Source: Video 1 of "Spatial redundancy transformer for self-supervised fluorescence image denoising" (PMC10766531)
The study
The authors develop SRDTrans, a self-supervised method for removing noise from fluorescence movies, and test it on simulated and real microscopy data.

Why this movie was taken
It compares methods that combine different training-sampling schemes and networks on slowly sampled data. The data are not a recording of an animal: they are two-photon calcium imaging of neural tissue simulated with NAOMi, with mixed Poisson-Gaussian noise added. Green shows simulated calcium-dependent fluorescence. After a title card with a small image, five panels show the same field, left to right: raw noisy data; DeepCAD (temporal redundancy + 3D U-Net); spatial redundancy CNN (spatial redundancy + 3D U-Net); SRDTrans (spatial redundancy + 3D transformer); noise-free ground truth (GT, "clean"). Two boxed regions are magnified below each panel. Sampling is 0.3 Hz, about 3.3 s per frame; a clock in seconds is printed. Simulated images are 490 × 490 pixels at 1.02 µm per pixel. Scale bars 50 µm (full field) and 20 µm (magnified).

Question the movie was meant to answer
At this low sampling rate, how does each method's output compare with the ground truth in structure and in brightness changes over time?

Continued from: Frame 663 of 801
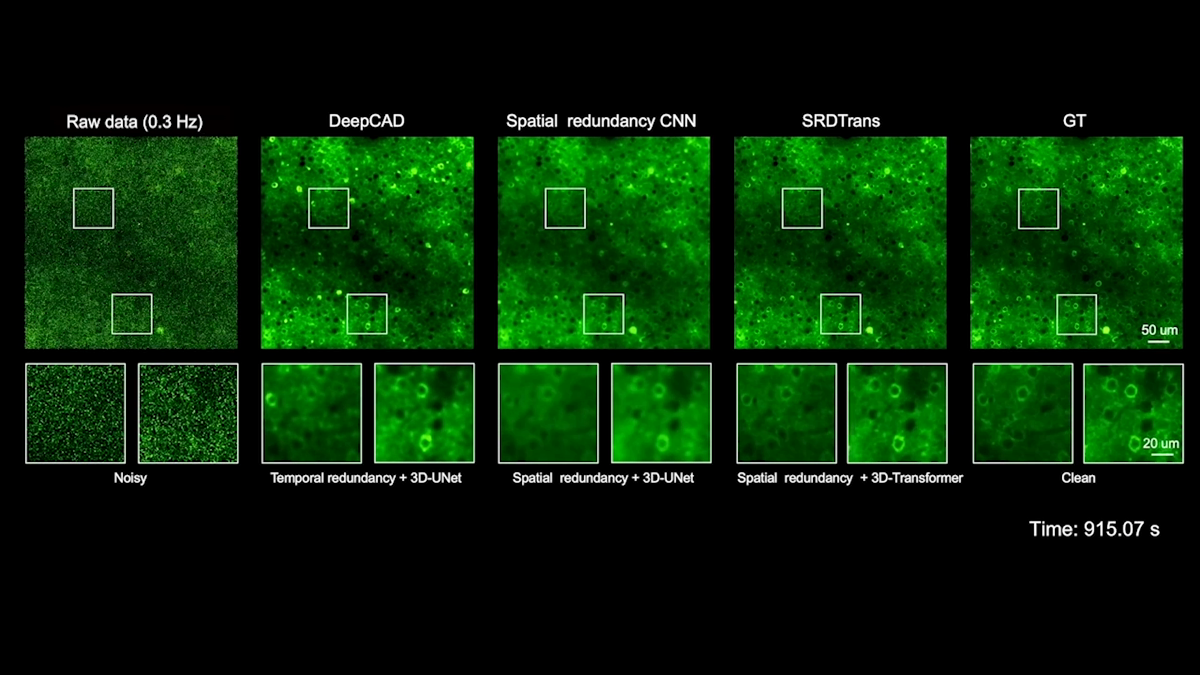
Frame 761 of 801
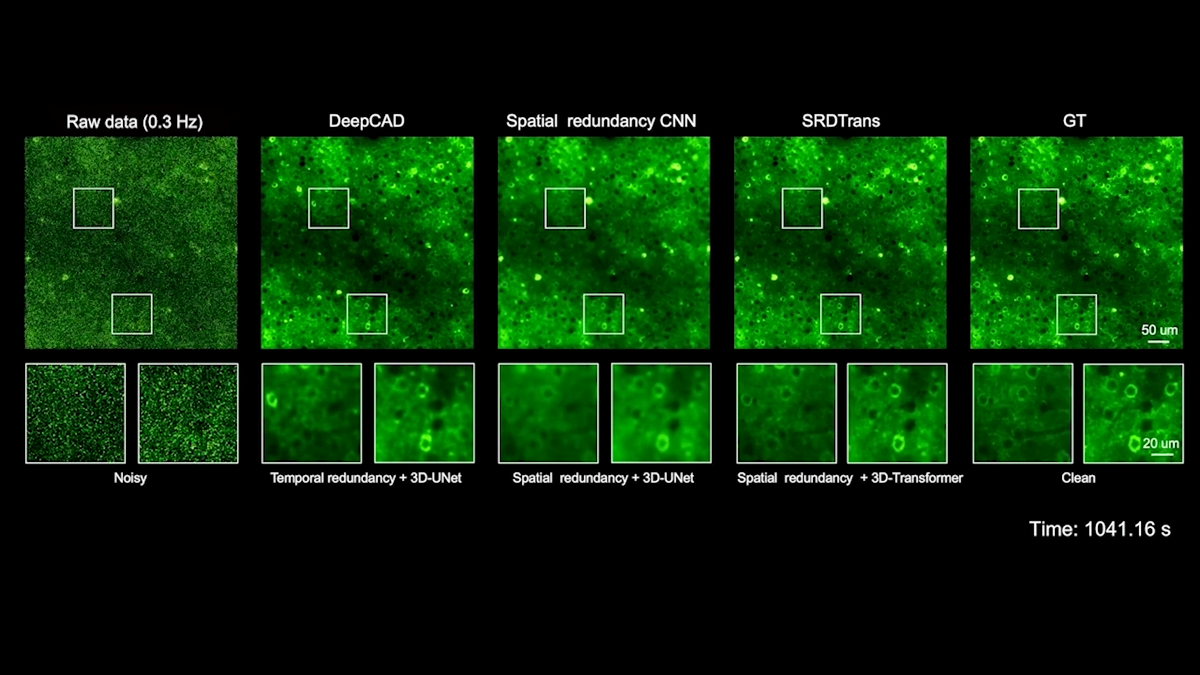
The simulated neurons alternate between broad activity and single-cell firing, ending with the soma touching the upper box active. In the ground truth, the upper box's left ring is filled at 935.77 s and moderate, with its nucleus dark, at 960.24 s, so one cell's response varies in size. Activity is sparse at 980.00 s, then a large group shines at 1000.70 s, including the lower box's filled lower ring. A soma left of the lower box and one at the right edge, about 300 µm apart, are bright together at 935.77 and 1021.40 s; every surge of the first in this stretch, five in all, is matched by the second. Coincidence is therefore unlikely, and shared drive in the simulated network is probable.

At 1021.40 s a fuzzy patch with short processes appears below the upper box's left ring, probably a dendrite; SRDTrans separates it from the ring better than the CNN.

DeepCAD shows the left ring weakly during its 935.77 s surge but clearly now, when it is quiet. Its lower ring also fades during the 1000.70 s surge, suggesting that it weights neighbouring samples more than the present one.

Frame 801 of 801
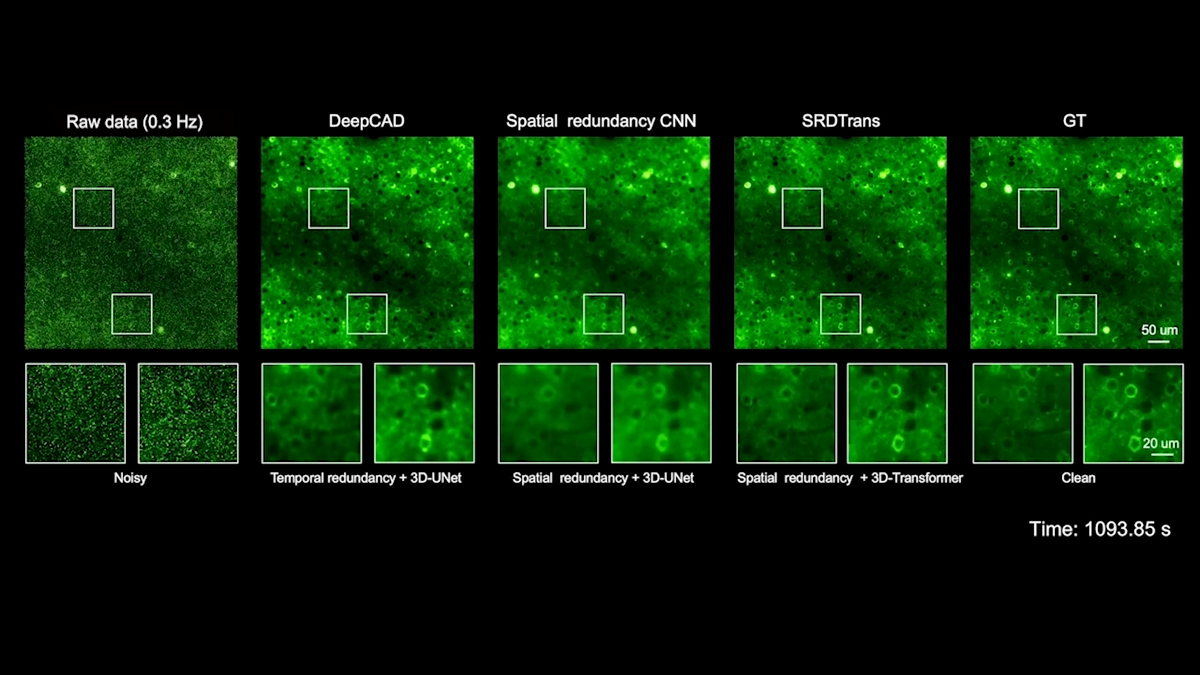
The simulated neurons keep rotating through brief firing to the end, with individual cells and processes returning. In the ground truth, the bright patch against the lower box's ring reappears at 1057.15 s with its sideways process and is gone by 1067.50 s, while the ring remains. Its return in the same place and shape strengthens the case for a dendrite or overlapping neuron. A soma beside and below the lower box is bright at 1051.51, 1077.85 and 1093.85 s but quiet at the views between, so calcium probably entered anew each time. The upper box's left ring rises at 1067.50 and 1083.50 s and rests between, then looks filled at 1086.32 s, when a larger group fires with it, including the distant pair left of the lower box and at the right edge. Finally, two somata left of the upper box and one at the top-right corner shine.

Both spatial-redundancy outputs recover these final cells; DeepCAD mutes or misses them and never shows the patch. SRDTrans keeps the ring separate from the patch where the CNN merges them, and resolves resting rings best, although thin processes stay weak. Overall it is closest to the ground truth in anatomy, while the CNN follows somatic calcium changes about as well.

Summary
The neurons in this NAOMi-simulated tissue carry a calcium indicator in their cytoplasm, so resting somata appear as rings around dark nuclei within neuropil. In real neurons, spikes admit calcium, the indicator brightens, then calcium is removed and the signal fades. From 173.64 to 1093.85 s the ground truth shows rotating activity: different somata light up, fade and sometimes return, while the anatomy stays fixed. Near-silent views, such as 446.50 and 915.07 s, alternate with larger active groups, for example at 190.57, 297.84, 654.44, 858.62, 873.67, 907.55 and 1086.32 s. About 90% of surges above half their cell's maximum occupy a single sample; two rings were quiet at 793.70 s, bright at 798.40 s and resting by 803.11 s. A patch with a thin process appeared at 873.67 s, vanished by 879.32 s and reappeared at 1057.15 s, probably as a dendrite or overlapping neuron. Many samples are shown twice, and the printed clock advances about 4.2 s per new sample rather than the stated 3.3 s, so true rise and decay rates, and spike numbers, remain unknown.

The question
The movie answers clearly, although it prints no traces or error values and its displayed panels are compressed. DeepCAD draws stable rings well but does not follow transients: across about 200 bright spots its brightness has a median correlation with the ground truth near 0, against 0.88 for both spatial-redundancy methods. It lacks the bright patch at 873.67 s (frame 631) and the final somata at 1093.85 s (frame 801), and shows a quiet cell bright at 446.50 s (frame 299). Its signal resembles a broad average of samples before and after, with almost no weight on the present one. The spatial-redundancy CNN, also a 3D U-Net, follows the transients, which points to training sampling as the cause; in related work, temporal training is said to need adjacent frames with nearly identical signals (PMC9931589). The CNN blurs resting rings and merges ring with patch. SRDTrans matches the ground truth's structure best (median structural similarity about 0.88, against 0.85 for the CNN and 0.80 for DeepCAD) but follows somatic calcium changes no better than the CNN. Both underestimate a moderate event at 550.94 s, and SRDTrans nearly loses the thin process in frame 631.

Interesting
Because the tissue is simulated, these observations first test the model; real tissue would need separate recordings.

1. Neurons become active together more often than independent timing predicts: the number of active cells varies about twice as much as when each cell's timing is shifted at random. Much of this comes from small sets firing in lockstep, such as the somata left of the lower box and at the right edge, about 300 µm apart (correlation 0.89). Shared drive is likely, since NAOMi is described as modelling correlated bursting neurons on a random network (PMC8699247). I am confident of the coactivity, less of its source. Compare it with the simulated connections, then image real cortex faster.

2. The patch against the lower ring recurs with its sideways process while the ring persists (873.67, 1057.15 s). It is probably a dendrite or overlapping neuron whose calcium could contaminate the ring's trace; I am moderately confident. Trace it in the simulated three-dimensional anatomy and correlate it with each candidate's spikes.

3. The upper box's left ring is filled at 935.77 s but moderate, with a dark nucleus, at 960.24 s. The size difference is clear; spike number, sampling phase or, for the filling, display saturation could explain it. Compare known spike times with unsaturated intensity profiles; in real neurons, pair imaging with electrical recording.

